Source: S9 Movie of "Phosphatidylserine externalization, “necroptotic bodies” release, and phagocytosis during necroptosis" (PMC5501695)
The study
The authors trigger apoptosis or necroptosis (a caspase-independent form of cell death that requires the protein MLKL) in several cell types. They follow phosphatidylserine, a membrane lipid, on the cell surface and the integrity of the membrane, using flow cytometry, western blots and live imaging.

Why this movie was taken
It is one of a set of HaCaT (human keratinocyte line) movies comparing untreated cells, cells given a death stimulus, and cells given the stimulus plus an inhibitor. Here the cells receive TSZ (TNFα + SMAC mimetic + the caspase inhibitor zVAD) with gsk872, a RIPK3 inhibitor, added 30 minutes before. Annexin V-FITC (green) binds exposed phosphatidylserine; propidium iodide (PI, presumably the red signal) is a cell-impermeant dye that binds nucleic acids. Both are overlaid on a transmitted-light image. Single field, IncuCyteZOOM, one picture every 30–45 min, 16 frames; no clock or scale bar is visible in the frames checked.

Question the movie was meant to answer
Under TSZ plus gsk872, do cells become annexin V and/or PI positive, how many, when, and how do the two signals relate in single cells?

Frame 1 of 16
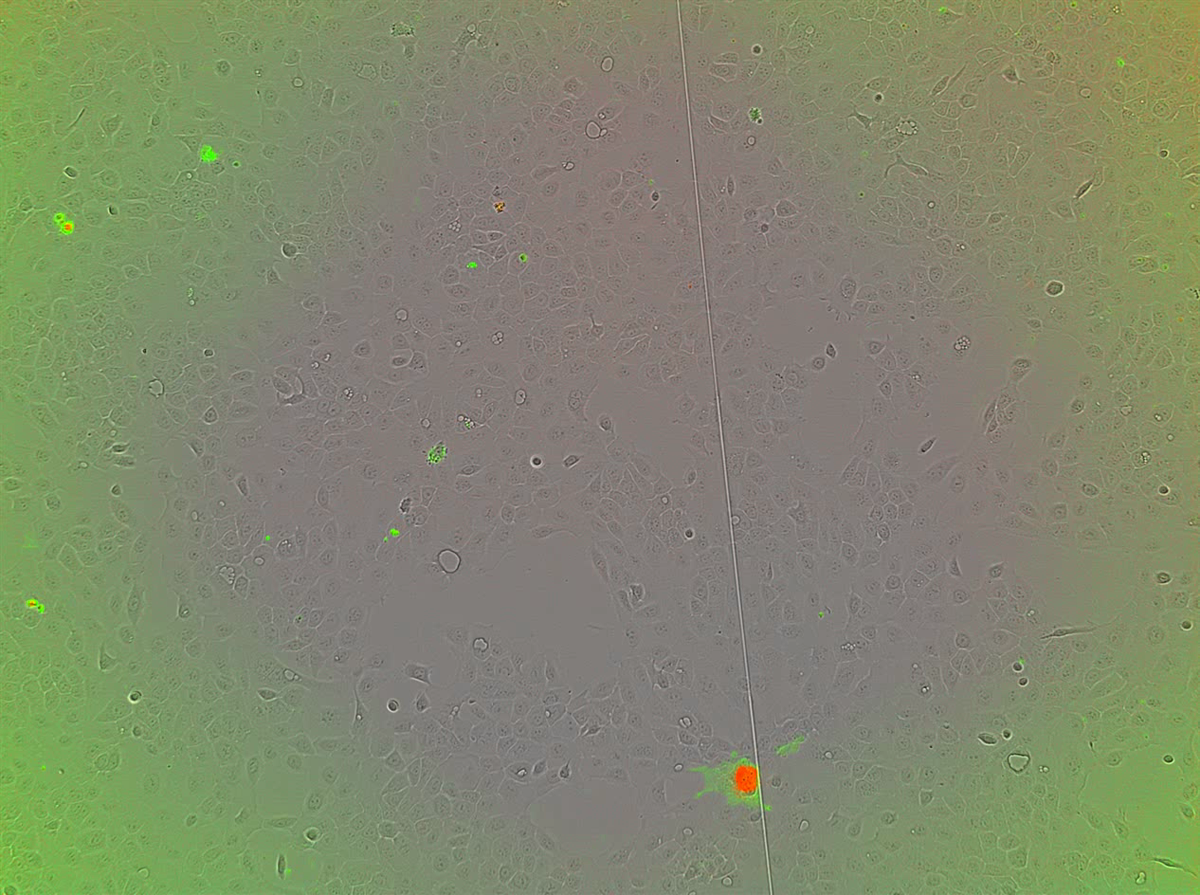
HaCaT keratinocytes grow here as an adherent sheet, flat polygonal cells with visible nuclei and nucleoli, interrupted by a few cell-free gaps. A living keratinocyte keeps phosphatidylserine on the inner leaflet of its plasma membrane and excludes PI, so it should carry neither label. TSZ is designed to break that state: TNFα engages its receptor, the SMAC mimetic removes cIAPs that would hold RIPK1 in survival signalling, and zVAD blocks caspase-8. From other work, RIPK1 then activates RIPK3, which phosphorylates MLKL, and MLKL moves to the plasma membrane and permeabilizes it. Gsk872 inhibits RIPK3 kinase, so the movie asks whether blocking that step keeps phosphatidylserine inside and the membrane sealed.

At the start nearly all cells are spread and unlabelled; the broad haze toward the field edges is uneven background, not phosphatidylserine exposure. A few small, granular or fragmented bodies bind annexin V, some also with PI, probably background death and debris. One large, still-spread cell has a PI-filled nucleus and annexin V across its body. Its membrane is already open, so annexin V may be reaching inner-leaflet lipid, and this cell cannot tell us which signal came first. These early positives form the baseline for counting new deaths.

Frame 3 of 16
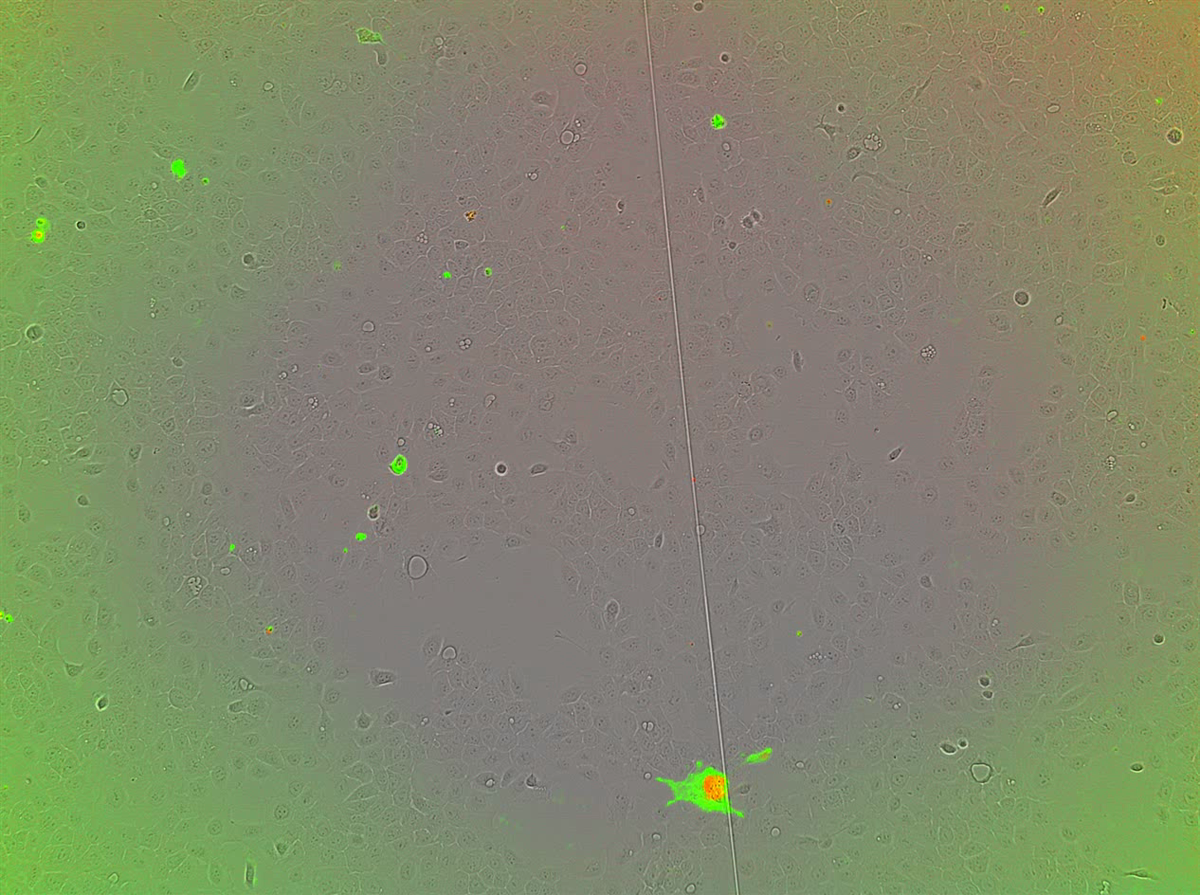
The keratinocyte sheet is still holding its membranes intact, with no wave of new death. Nearly all spread cells stay annexin V- and PI-negative. This quiet cannot yet be credited to gsk872, because a sheet given TSZ alone is equally free of new death at this frame; the death signal is probably still building.

Most of the change is in cells already failing at the start, and it appears only in the latest frame. Two granular, blebbed cells with patchy annexin V have become compact, brightly labelled bodies without clear PI, and a granular cell near the field margin is now distinctly annexin V-positive. These cells expose phosphatidylserine without detectable PI entry, probably as background death that began before the movie.

The large PI-positive cell binds much more annexin V, probably because the probe keeps reaching lipid through its open membrane. Its nuclear PI persists; it looks weaker mainly because annexin V now overlaps it. Its elongated neighbour also brightens and shows slight PI. Because several positives brighten together, continued probe binding or display scaling may contribute.

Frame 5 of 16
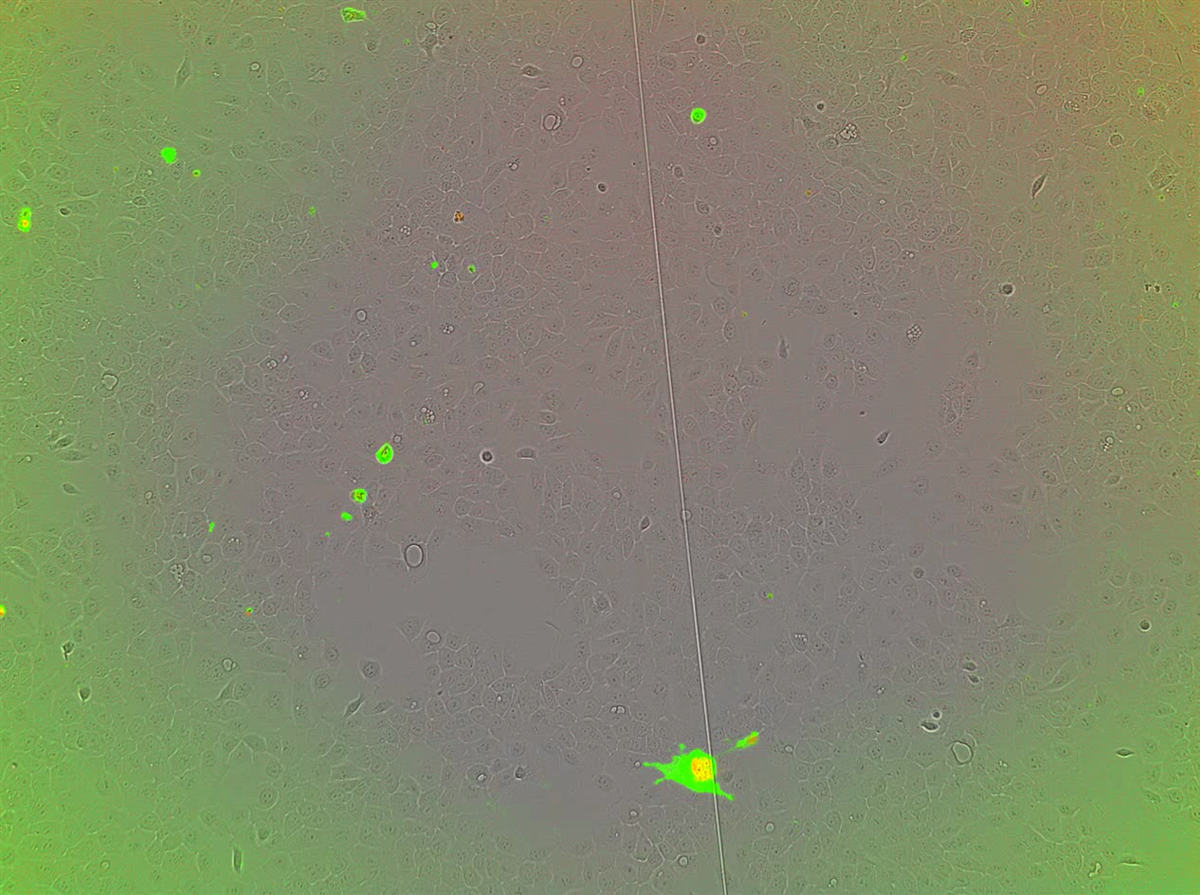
The keratinocyte sheet remains quiet under TSZ plus gsk872: after two more intervals (roughly 60–90 minutes), the spread cells keep their contacts and remain free of annexin V and PI. With TSZ alone, some spread keratinocytes are already exposing phosphatidylserine by this frame, so a delay caused by gsk872 is becoming plausible.

The clearest new event is one small, already shrunken and granular cell near the central gap. It has only a faint annexin V rim and no PI at first, then becomes strongly annexin V-positive within a single interval, with a first trace of PI on one side. A little phosphatidylserine was therefore accessible before PI, but most exposure and the first PI entry fall within the same interval and cannot be ordered. Because the cell looked unhealthy beforehand, this is probably sporadic death; one cell cannot reveal whether RIPK3 signalling leaked past gsk872 or zVAD left some caspase activity.

In the large permeabilized cell, annexin V keeps accumulating, now over the nucleus too, while PI persists there. Its elongated neighbour shows more distinct PI alongside annexin V, consistent with its membrane becoming leaky as well.

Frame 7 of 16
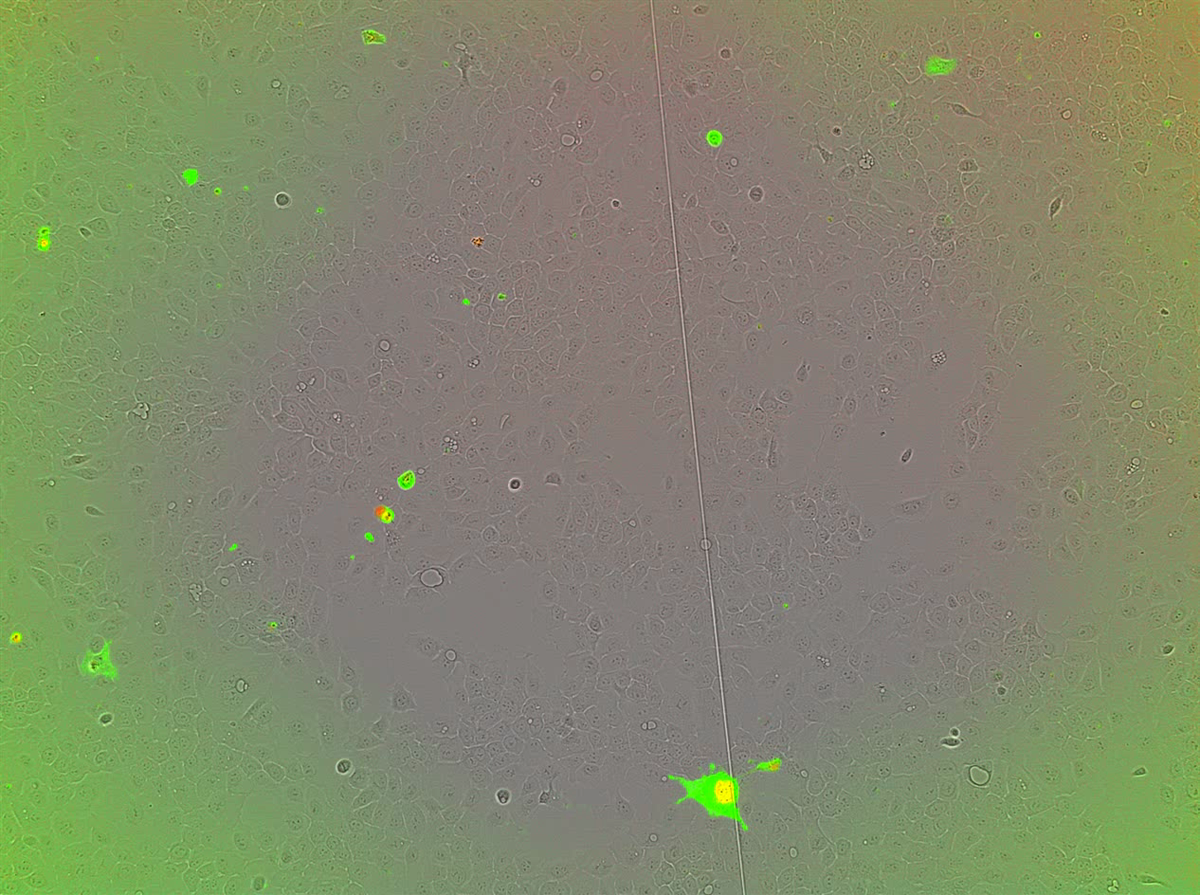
Almost the whole keratinocyte sheet still excludes both probes, but two cells that had kept a broad, spread outline have now started to expose phosphatidylserine. One lies near the upper margin and one in the lower part of the sheet. Each becomes annexin V-positive across its body within the latest interval, without clear PI, although a contracted dark body already marked the lower one's site.

Restraint of TSZ is now clear by comparison: this field holds about twenty labelled cells or bodies, like an untreated sheet at the same frame, whereas TSZ alone has about 140. RIPK3 kinase activity therefore probably drives the early wave. In other work, necroptotic cells expose phosphatidylserine before the membrane fails [PMC6551822], so the two spread cells could be escaping gsk872, but background death is equally possible.

Near the central gap, a small annexin V-positive cell goes from a trace of PI to strong PI over two successive frames, mostly on one side. Its membrane has probably failed, though an adjoining dead body could hold some of the PI. Its equally bright neighbour remains without clear PI, so the delay varies or permeabilization may not follow.

A few unlabelled cells have rounded up, possibly for mitosis.

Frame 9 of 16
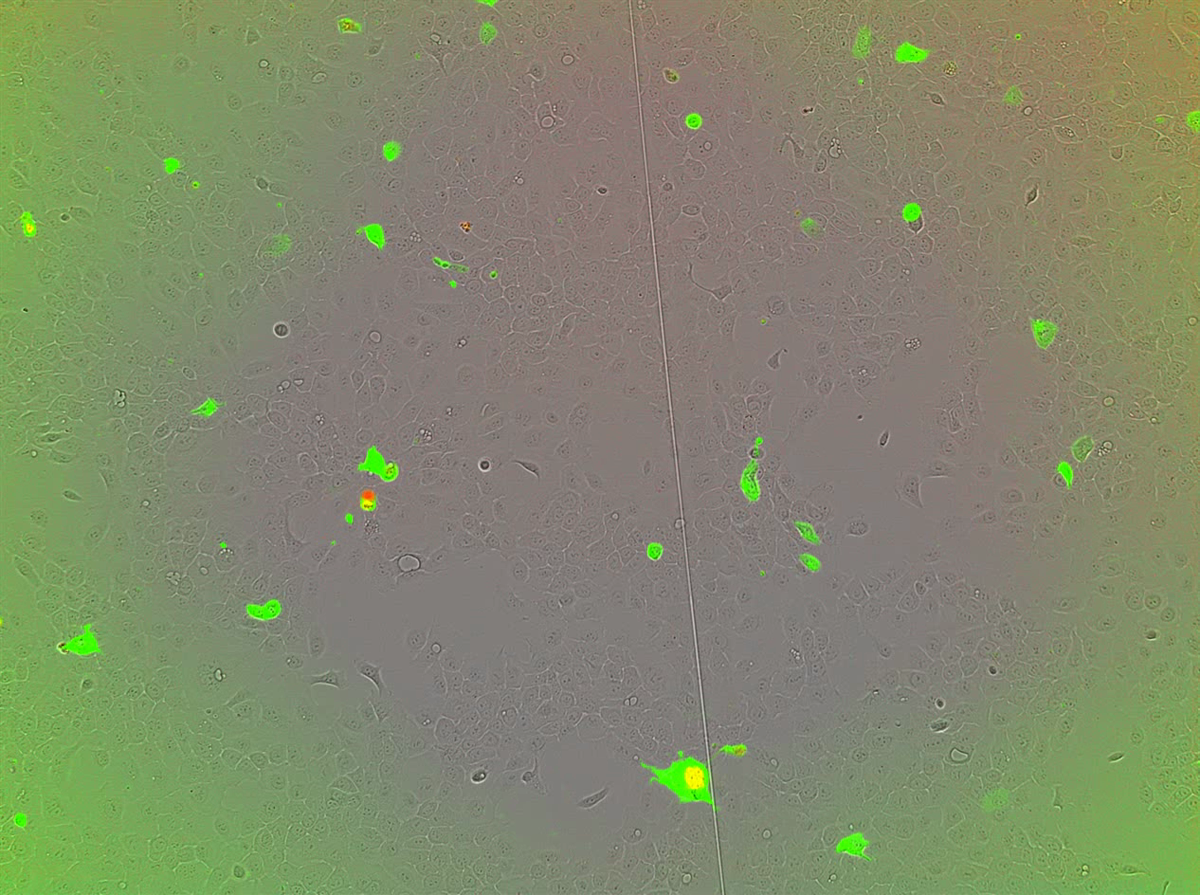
The sheet has moved from sporadic losses to a scattered wave of phosphatidylserine exposure: a handful of new annexin V-positive keratinocytes appear in the first interval, and roughly twenty have accumulated by the second. Several still-spread cells, including one touching the compact body near the central gap, go from faint label to bright within one interval, so each exposes lipid progressively over tens of minutes. Positives are mostly scattered among unlabelled cells, suggesting each crosses its own death threshold.

None of these new cells shows clear PI, and the two spread cells first labelled earlier have brightened yet still exclude it. Their membranes apparently remain sealed for at least 60–90 minutes.

This is where the sheet begins to part from an untreated one, which has nearly as many labelled bodies at this frame but only about half the labelled area, because here whole spread cells are exposing lipid. TSZ alone has already labelled about 250 cells, so death under gsk872 is late and limited. The new cells keep smooth outlines, as cells dying under TSZ alone do, which fits residual RIPK3–MLKL signalling; caspase-dependent death escaping zVAD remains possible.

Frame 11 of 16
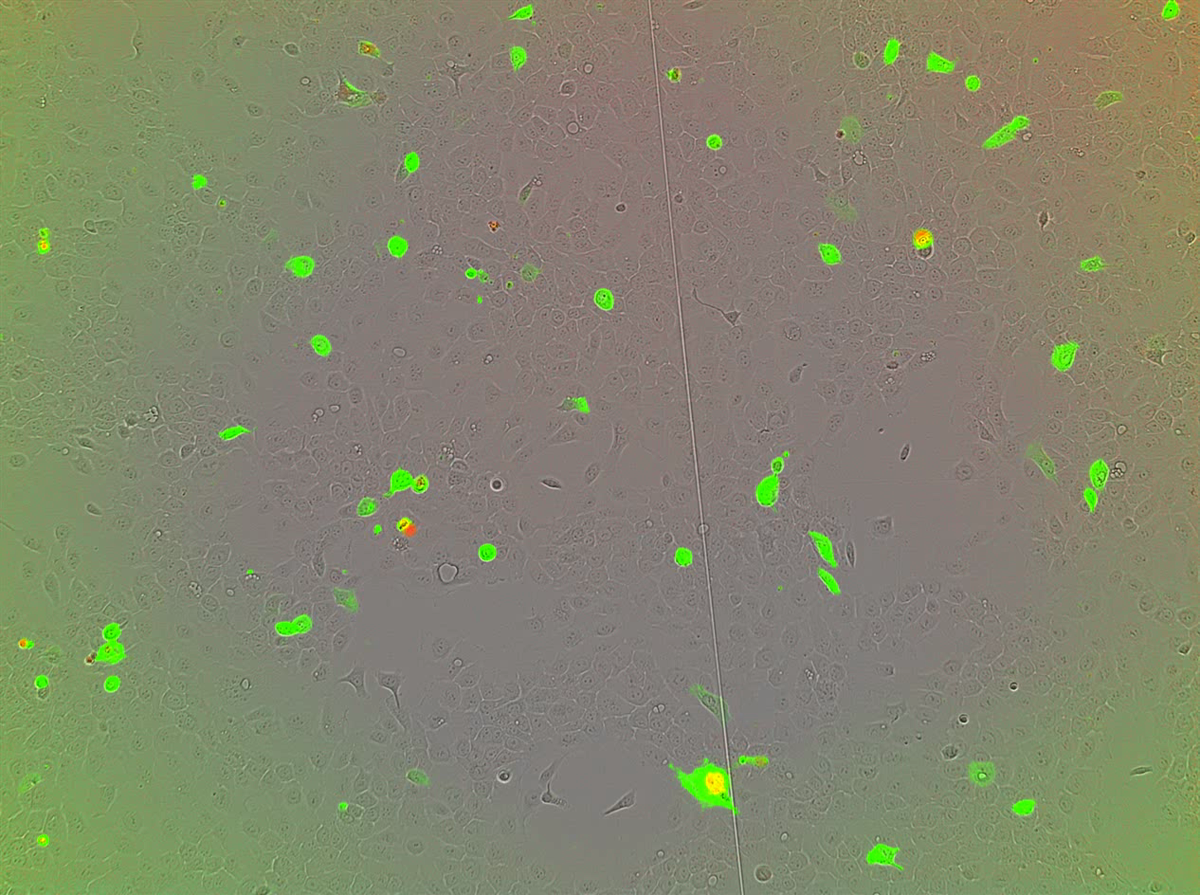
Phosphatidylserine exposure keeps recruiting keratinocytes, and a second step, membrane failure, now follows in a few of them. Between fifty and sixty cells or bodies bind annexin V, including the early dead ones, against about thirty-five two intervals ago, while most of the sheet stays unlabelled. An untreated sheet has only about thirty-five at this frame, so background death no longer explains the count. Recruitment is still mainly scattered, but three cells beside or near an older positive at one margin have also become labelled, possibly by chance or through a local signal.

Several exposing cells then lose their spread form: one shortens into a pear shape, and a faintly labelled flat cell becomes a bright sphere within one interval, suggesting failing adhesion or cortical contraction. They do not break into the blebbed, granular clusters that HaCaT cells form under TNFα plus SMAC mimetic without zVAD, so their shape argues against full apoptosis.

A compact cell that had been annexin V-positive and PI-negative since frame 8 abruptly fills with PI, about 1.5–2.3 h after exposure, and a small margin body gains some too. This supports exposure preceding permeabilization. Most positives still exclude PI, so the delay is long or variable. Neither label reports MLKL or caspase activity directly.

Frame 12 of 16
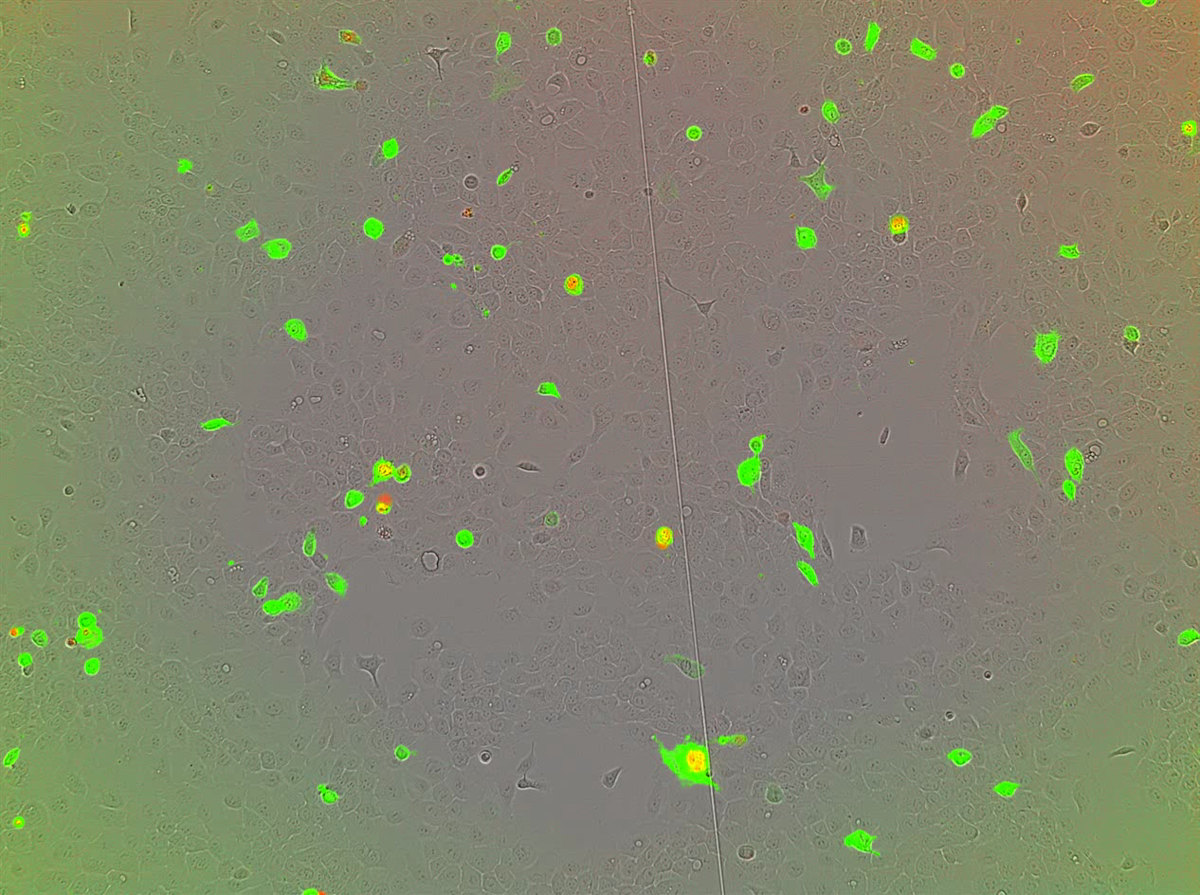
Membrane failure is now catching up with phosphatidylserine exposure in a few more keratinocytes. Three cells that were strongly annexin V-positive without clear PI one interval ago now contain PI: two rounded cells lying apart, and one in the cluster beside the central gap. They were first labelled two, three and four intervals earlier, so the membrane stayed sealed for roughly 1–3 h after exposure, then let PI fill the nucleus within a single interval. Most exposing cells, including several equally bright ones, still exclude PI, so bright annexin V alone does not predict when the membrane opens.

Recruitment also continues, with roughly sixty to seventy positives. Several faintly labelled cells become bright: one contracts into a compact lens, while an elongated cell and a star-shaped cell keep their processes, so exposure does not require rounding. Another spread cell near the large permeabilized one stays faint and has begun to dim, showing that progression varies.

Most of the sheet remains unlabelled. When MLKL itself is inhibited with NSA, TSZ labels no more cells than an untreated sheet has at this frame, about thirty. The extra death here is therefore most simply slowed RIPK3–MLKL death, though a separate effect of gsk872 is not excluded.

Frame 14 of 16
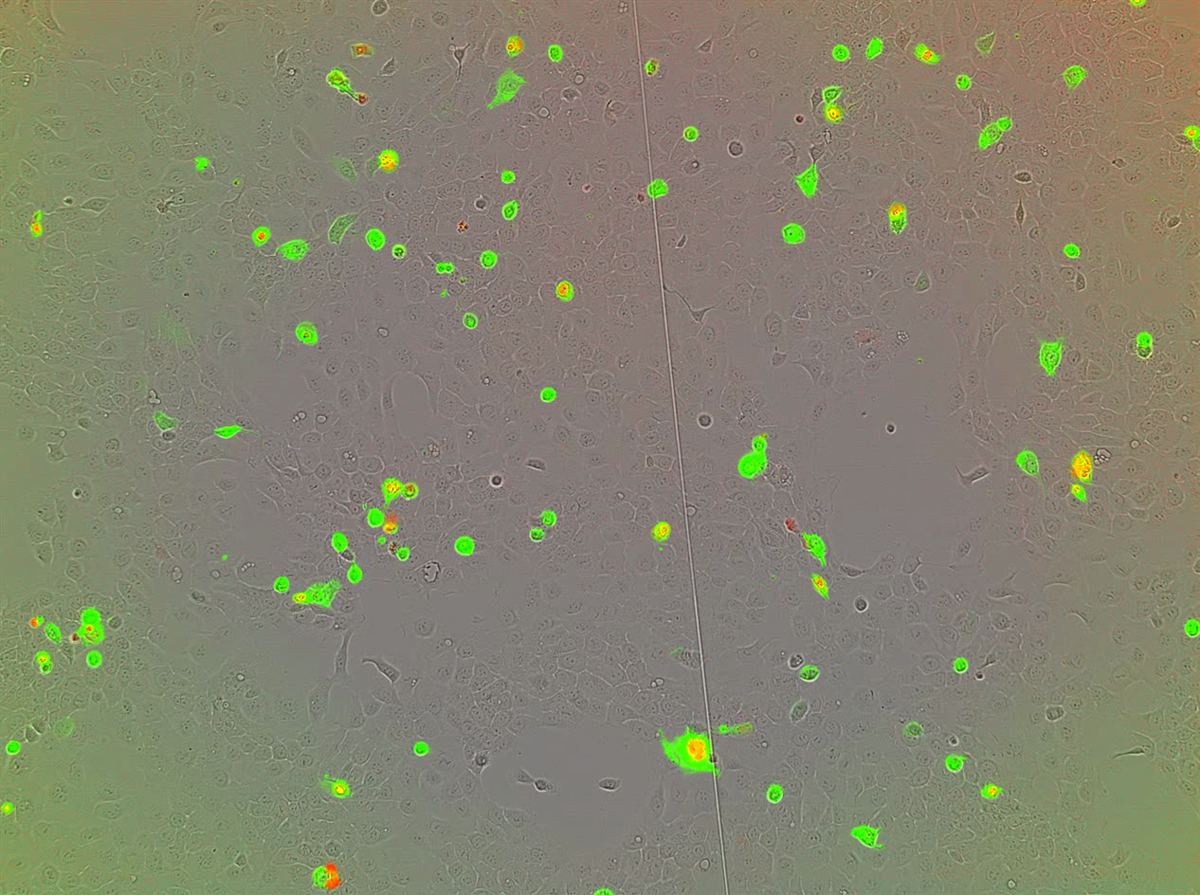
Membrane failure is now the faster-growing step: about twelve keratinocytes that were annexin V-positive without clear PI have become PI-positive over these two intervals, about five in the first and seven in the second. They include spread, elongated and compact cells across the sheet. Each had exposed phosphatidylserine two to six intervals earlier, so permeabilization again follows exposure, after delays of about 1 to more than 3 h. Other bright cells still exclude PI, including the spread partner of a newly PI-positive cell beside the central gap.

Recruitment continues, with roughly eighty to ninety positive cells or bodies. Several faint cells become bright and round, while the elongated and lens-shaped positives shorten or become spherical, probably through failing adhesion or cortical contraction.

The faint spread cell near the large permeabilized one keeps losing annexin V, down to about a tenth of its frame 11 level, leaving a small labelled spot at its edge. Its outline and nucleus stay sharp while neighbours brighten, so focus is an unlikely cause; it may be shedding or re-internalizing exposed lipid. Most of the sheet remains unlabelled, so death under gsk872 is spreading but incomplete.

